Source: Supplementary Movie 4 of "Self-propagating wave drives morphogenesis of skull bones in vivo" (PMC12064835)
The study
The authors explant whole skull caps from mouse embryos and image them live, alongside stiffness measurements, biophysical modelling and perturbations, to ask how the frontal bones of the skull expand toward the top of the head and what accounts for the motion of bone-forming cells (osteoblasts).

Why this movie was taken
It is part of the basic description of cell behaviour at the osteogenic front, the border between labelled osteoblasts and undifferentiated mesenchyme. The explant is from an unperturbed E13.75 Osx1-GFP::Cre embryo, in which a GFP::Cre fusion protein marks osteoblast nuclei; mesenchymal cells ahead of the front are unlabelled. The single panel appears to be shown in inverted grey, so labelled nuclei look dark on a pale background. Coloured dots and trailing lines mark seven individually tracked nuclei and their paths. A text title card opens the file. A clock in minutes is printed, reading 360 min in the last frame; the frame interval is not stated. Scale bar 50 µm. Anatomical directions are not labelled in the frame.

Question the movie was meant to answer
How do individual osteoblast nuclei at the front move over time, and what happens to their positions relative to their neighbours?

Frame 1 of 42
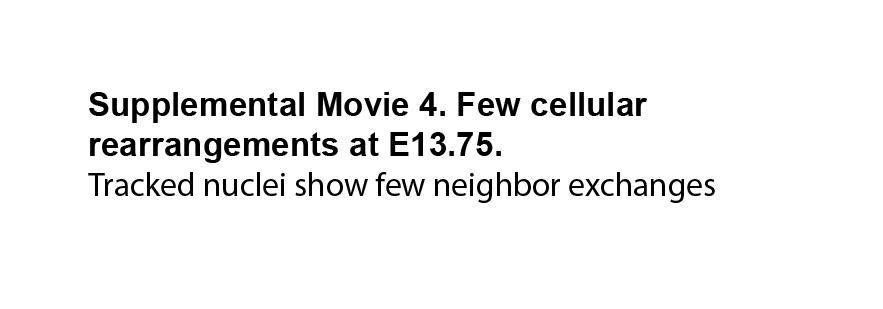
The frontal bone begins as a condensation of neural-crest-derived cells above the eye and expands toward the top of the head within a thin layer of mesenchyme between skin and brain. At its leading edge, the osteogenic front, cells committed to bone express Osx1 (osterix, Sp7), a transcription factor required for osteoblast differentiation, and lay down collagen-rich matrix. Here the Osx1-driven GFP::Cre marks osteoblast nuclei, while the mesenchyme ahead stays unlabelled. The front could advance because osteoblasts crawl, because division and matrix deposition push cells outward, because mesenchymal cells switch on Osx1 at the edge, or by a mixture of these.

Tracking nuclei helps separate these options. Cells migrating independently should slip past each other and swap neighbours, whereas cells carried by an expanding or solid-like tissue should move while largely keeping their arrangement. Coherent motion alone would not exclude collective migration, and nuclei report neighbour relations only indirectly, since membranes are unmarked.

No tissue is visible yet: the opening frame is a title card, so the state of the front cannot be judged. The card gives the authors' conclusion, few neighbour exchanges at E13.75, which the seven tracks to come must support.

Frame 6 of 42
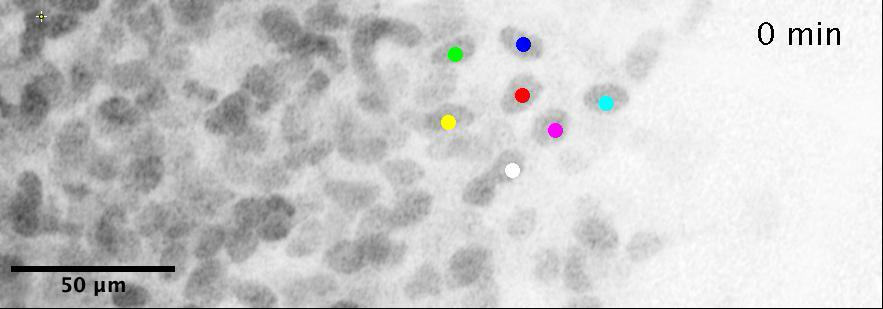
The osteogenic front at time zero is a graded border, with no sharp edge. On the bone side, Osx1-GFP nuclei are crowded, partly overlapping and strongly labelled; toward the mesenchyme they become sparser and fainter, until only a few weak nuclei remain. The weak outer nuclei are probably cells that switched on Osx1 recently, as recruitment at the edge would predict, but a single time point cannot show this. A thinner cell layer or nuclei lying out of focus could also lower the signal.

The seven tracked nuclei lie in this sparse outer zone, one near the middle with the other six around it, most about one to two nuclear diameters apart. That layout gives a clear test: an exchange would show as a surrounding nucleus slipping past another or leaving the group. Unlabelled mesenchymal cells may occupy the pale gaps, so these nuclei are not necessarily in adjacent cells. No movement can be judged yet.

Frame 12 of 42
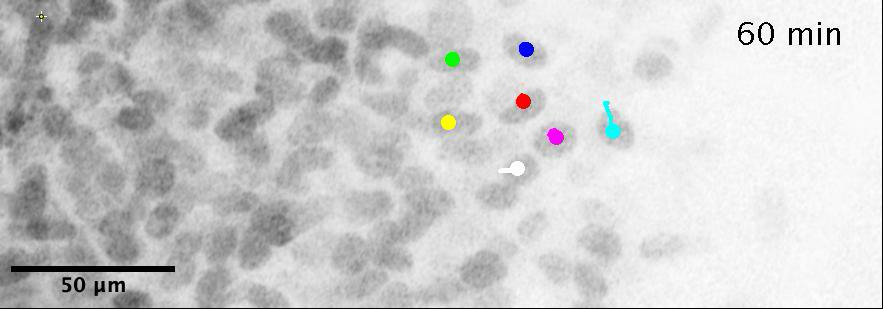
Over the first hour the tracked osteoblasts mostly hold their arrangement, moving slowly and unevenly, while the bone behind them is already sliding outward. Six of the seven tracked nuclei end within about 2 µm of where they began, and all seven keep their places around the central nucleus. Four of them drift about 1.5 to 2 µm the same way along the front. The crowded bone shifts roughly 2 to 3 µm outward over the same hour, so the group is probably carried and slightly compressed by tissue pressing from behind, although explant drift would contribute a common shift.

The outermost tracked nucleus is the exception. It shifts roughly 9 µm, mainly after 30 min, and its long axis turns as it goes. It travels mostly along the front and only slightly outward, swinging around its nearest tracked neighbour at a distance of 17 to 20 µm, so no exchange is seen. Cells at the sparse edge are probably less confined, but active crawling and local tissue deformation could both move it.

Proliferation is already under way in the bone: two plate-like bodies lie about 13 µm apart at 10 min, probably an anaphase, roughly along the outward axis. I see no convincing new Osx1 activation ahead of the group.

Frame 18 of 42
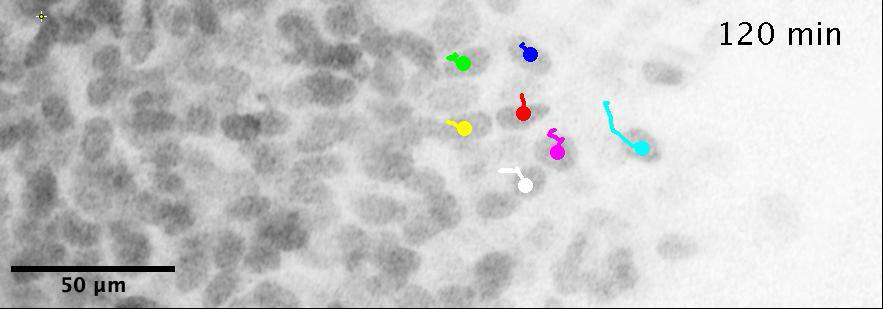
The front now spreads outward unevenly as osteoblasts divide both within the bone and at its edge. Deep in the bone, one nucleus splits into two plates by 70 min; another condenses by 80 min and splits at 90 min. A third, among the sparse nuclei near the front, does the same by 110 min. All three pairs, like the probable one at 10 min, separate within about 35° of the outward axis, suggestive but too few to establish a bias. Nothing here ties a division to the tracked motion.

The two innermost tracked nuclei shift about 3 to 5 µm toward the mesenchyme. The crowded bone behind them moves outward by a similar 2 to 4 µm, so they are probably being carried with it, by bone expansion or partly by explant drift. The central nucleus and its edgeward neighbour move mostly along the front. The outermost nucleus goes about 10 µm, now mainly outward, so its spacing from its nearest tracked neighbour widens from about 17 to 26 µm. This separation is more than shared carriage can give; local crawling or tissue stretching could each explain it. Still, no tracked nucleus slips past another: the arrangement deforms without a visible exchange.

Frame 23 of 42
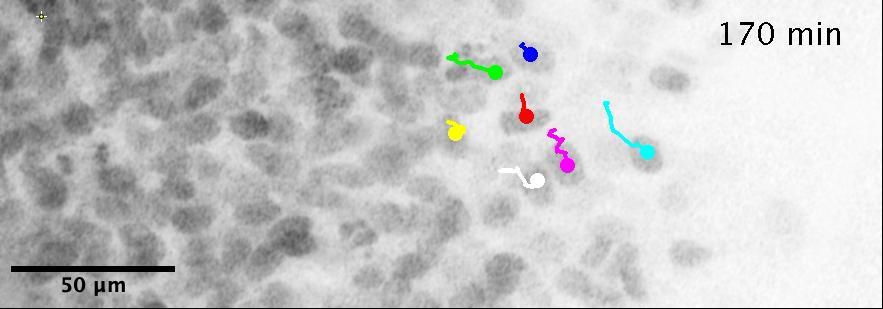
The front now moves unevenly, with the earlier leader slowing while a neighbour of the tracked group breaks up. The outermost tracked nucleus shifts only about 2 µm in 50 min, and its gap to its nearest tracked neighbour holds at roughly 25 µm, so its earlier run was transient. That neighbour shifts about 5 µm, and another closes to within 11 µm of it.

Of the two innermost tracked nuclei, one marker slips back about 3 µm and the other advances about 10 µm. Some 7 µm of that comes in the last 10 min, when the leading end of its elongated nucleus moves less than 1 µm, so most of the jump is marker placement. Beside it, a large pale untracked nucleus disappears, a dense mass lies there at 160 min, and clumps of unequal size follow at 170 min. This looks more like a dying cell than a division.

Proliferation continues: paired plates appear at the bone margin at 150 min, and a deeper nucleus condenses, then separates by 170 min. Both split roughly along the outward axis, as did the earlier pairs, so an orientation bias now looks likely.

Next to the leader, a nucleus absent at 60 min has grown from barely detectable to clearly visible. It may be a mesenchymal cell switching on Osx1, as Supplementary Movie 5 of this study reports ahead of another front, or a nucleus coming into focus.

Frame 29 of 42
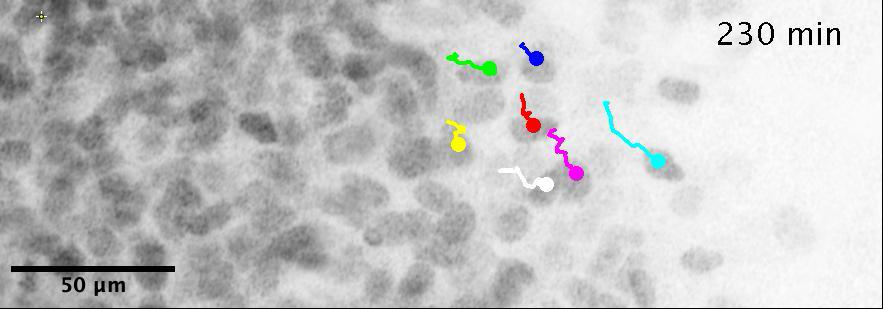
The front now moves more like a connected sheet. Six of the seven tracked osteoblasts shift about 2 to 4 µm in 60 min, outward and along the front in the same sense, and several tracked spacings barely change: about 18 to 21 µm from the central nucleus to its edgeward neighbour, and about 25 µm from there to the outermost one. No neighbour exchange is visible. Bone behind the group shifts a similar 2 to 3 µm outward and about 2 µm along the front, so passive carriage fits, but explant drift could contribute much of this motion.

Local freedom remains: the innermost nucleus whose marker jumped earlier slips back about 2 µm, and the outermost becomes elongated along its path, as crawling, stretching or simple rotation could produce. The clumps beside the group become separate round bodies at 180 min and are gone by 200 min, leaving no clear pair of daughters, which favours cell death there.

The deep mitotic pair from 170 min broadens and pales by 180 min, consistent with daughter nuclei re-forming. Another bone-side nucleus condenses at 180 min and by 190 min is two plates about 12 µm apart, again along the outward axis. Two paler bodies in their place at 200 min are probably its daughters.

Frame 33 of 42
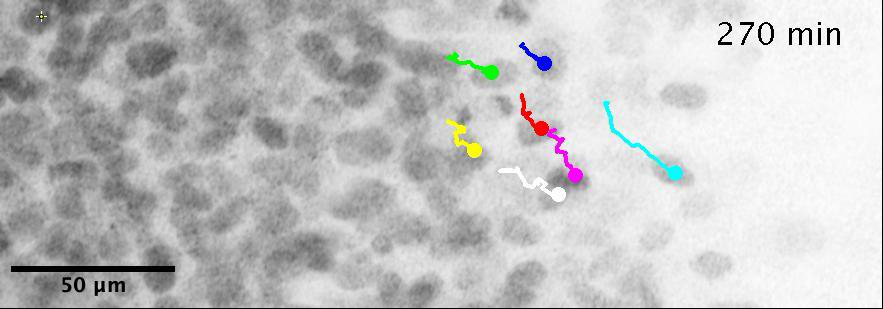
The front still advances together, but the tracked group deforms as it goes, so it behaves less like a rigid sheet than in the last hour. The outermost osteoblast moves steadily outward by about 6 µm in 40 min while its nearest tracked neighbour stays almost still, stretching their gap from about 25 to 30 µm. Behind them, an inner nucleus advances about 5 µm, and another marker jumps about 6 µm between 250 and 260 min. It closes to about 8 µm from its neighbour, where their nuclei overlap and marker placement is uncertain, yet no exchange is visible.

Bone behind the group moves about 3 µm outward over the same 40 min, as far as the average tracked cell. Shared carriage or explant drift therefore probably supplies much of the motion, but cannot explain the differences between neighbours.

A large untracked nucleus within the group condenses by 260 min and gives way at 270 min to two small dense plates about 12 µm apart near the outward axis, most likely a division. Neighbouring spacings change by only 1 to 2 µm, so no local push is evident.

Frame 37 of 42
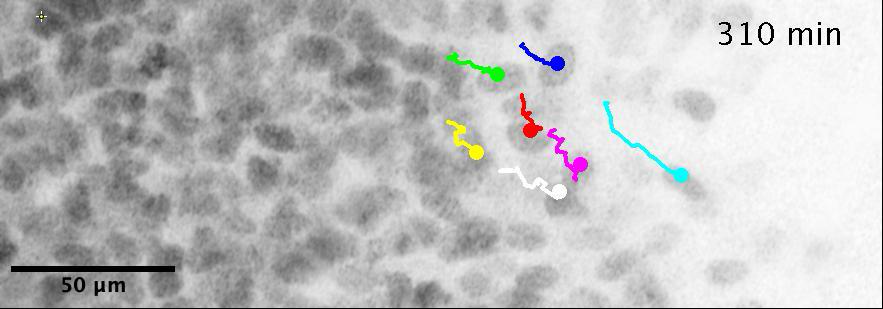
The labelled cells now divide in a burst, including one far out in the mesenchyme, while the tracked group loosens. A very faint Osx1-positive nucleus, isolated ahead of the front since the start, condenses by 290 min and at 300 min is two plates about 17 µm apart. Its division shows that the front has scattered, proliferating outposts that the main mass has not yet reached. A nucleus at the sparse edge beside the group and one inside the bone also reach anaphase by 300 min. All three pairs lie within about 20° of the outward axis. The plates seen at 270 min broaden, which supports division there too.

Two untracked edge nuclei advance unequally, one about 5 µm mainly outward and the other about 3 to 4 µm, partly along the front. The two innermost tracked nuclei gain only 1 to 2 µm, while the bone behind moves about 2 to 3 µm outward. Uniform drift cannot give these differences; local stretching, crawling or compression could.

Within the group, one osteoblast shifts about 3 µm outward between 280 and 290 min. The central marker retreats about 3 µm, but its nucleus hardly moves, so this is marker placement. The pair that overlapped at 270 min separates from about 8 to 11 µm on their original sides, without an exchange. The outermost marker gains only 2 µm, but its elongated nucleus extends ahead of it, so the track understates its advance.

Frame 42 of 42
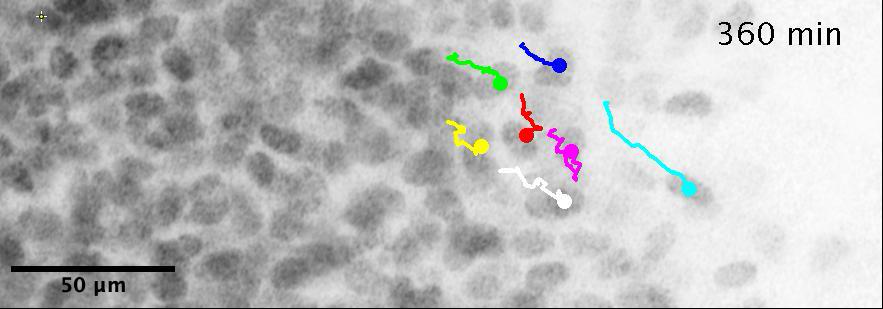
The tracked group ends almost stalled, and its osteoblasts have spread unevenly without visibly scrambling. Three tracked nuclei shift about 2 to 4 µm by 320 min, then barely move. The outermost marker's step brings it onto its elongated nucleus, so part is tracking catch-up. Its nearest tracked neighbour retreats about 5 µm, widening their gap from 31 to 38 µm. The bone behind still creeps outward by about 2 µm.

A deep nucleus condenses by 310 min into two dense, linked masses at 320 min, and paler nuclei lie there at 330 min, consistent with mitosis. The far-forward daughters re-form as two faint nuclei.

Over six hours net displacement ranges from about 8 to 36 µm. The six surrounding nuclei keep their order around the central one, supporting few exchanges. However, the leader's gap has doubled from about 17 µm, and one inner nucleus has advanced further outward than the central one, so unseen contacts may have changed. The bone behind has moved roughly 12 to 18 µm outward, at least as far as the tracked cells on average, so most of their outward motion is shared carriage by bone expansion, explant drift or both. Local crawling or stretching is needed only for departures from it, such as the leader. Nuclei alone cannot identify the driving force.

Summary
The osteogenic front is a graded border: crowded, strongly Osx1-GFP-positive osteoblasts on the bone side give way to sparse, fainter ones toward the mesenchyme. Over 360 min the crowded bone slid fairly steadily outward by about 12 to 18 µm, slowing only near the end. The seven tracked osteoblasts were displaced by about 8 to 36 µm, on average about 12 µm outward, so as a group they did not outrun the bone. Individually they moved unevenly: the outermost led until about 120 min, six of seven moved together from 170 to 230 min, and the leader pulled ahead again from 230 to 270 min. Some later jumps and reversals are marker placement, not nuclear movement. About twelve likely divisions occurred between 10 and 320 min, in the bone, at its edge and, at 300 min, in a faint isolated cell ahead of the front. A nucleus beside the leader became visible after 60 min, possibly new Osx1 activation. One untracked cell beside the group probably died around 160 to 190 min. Shared carriage by expanding bone, possibly including explant drift, plus local crawling or stretching fits best; the movie does not separate these forces.

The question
Largely answered for these seven nuclei. They move slowly, mostly with the tissue behind them, while keeping their arrangement. The six surrounding nuclei hold their order around the central one from 60 min (frame 12) to 360 min (frame 42), and two that overlapped at 270 min (frame 33) later separated on their original sides. I saw no clear exchange. Yet spacing is not fixed: the leader's gap to its nearest tracked neighbour doubled from about 17 to 38 µm, and one inner nucleus ended further outward than the central one. Seven nuclei without membranes cannot exclude lost contacts.

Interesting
First, all of the roughly twelve mitotic pairs separated within about 40° of the outward axis, whereas random in-plane orientation would put fewer than half there. Supplementary Movie 3 of this study reports oriented divisions at the front. They could lengthen the bone in its growth direction, or reflect tissue tension. The count is by eye in one explant. Measure division angles across many explants, and after reducing tension or contractility.

Second, labelled cells exist and divide ahead of the main front. The isolated faint cell was present at time zero and left two faint daughters; the nucleus that brightened beside the leader may be a new recruit or one coming into focus. Supplementary Movie 5 reports new differentiation ahead of another front. A membrane lineage reporter with full depth stacks would tell recruits from emigrants.

Third, the outermost osteoblast travelled furthest, about 36 µm, and elongated along its path, and one untracked edge nucleus moved about 28 µm outward. Edge cells may be less confined, crawling or being stretched by softer surroundings. Another edge nucleus moved no further outward than the bone, so the effect is local. Sparse membrane and actin labelling, with tissue ablation ahead or behind, would distinguish these.

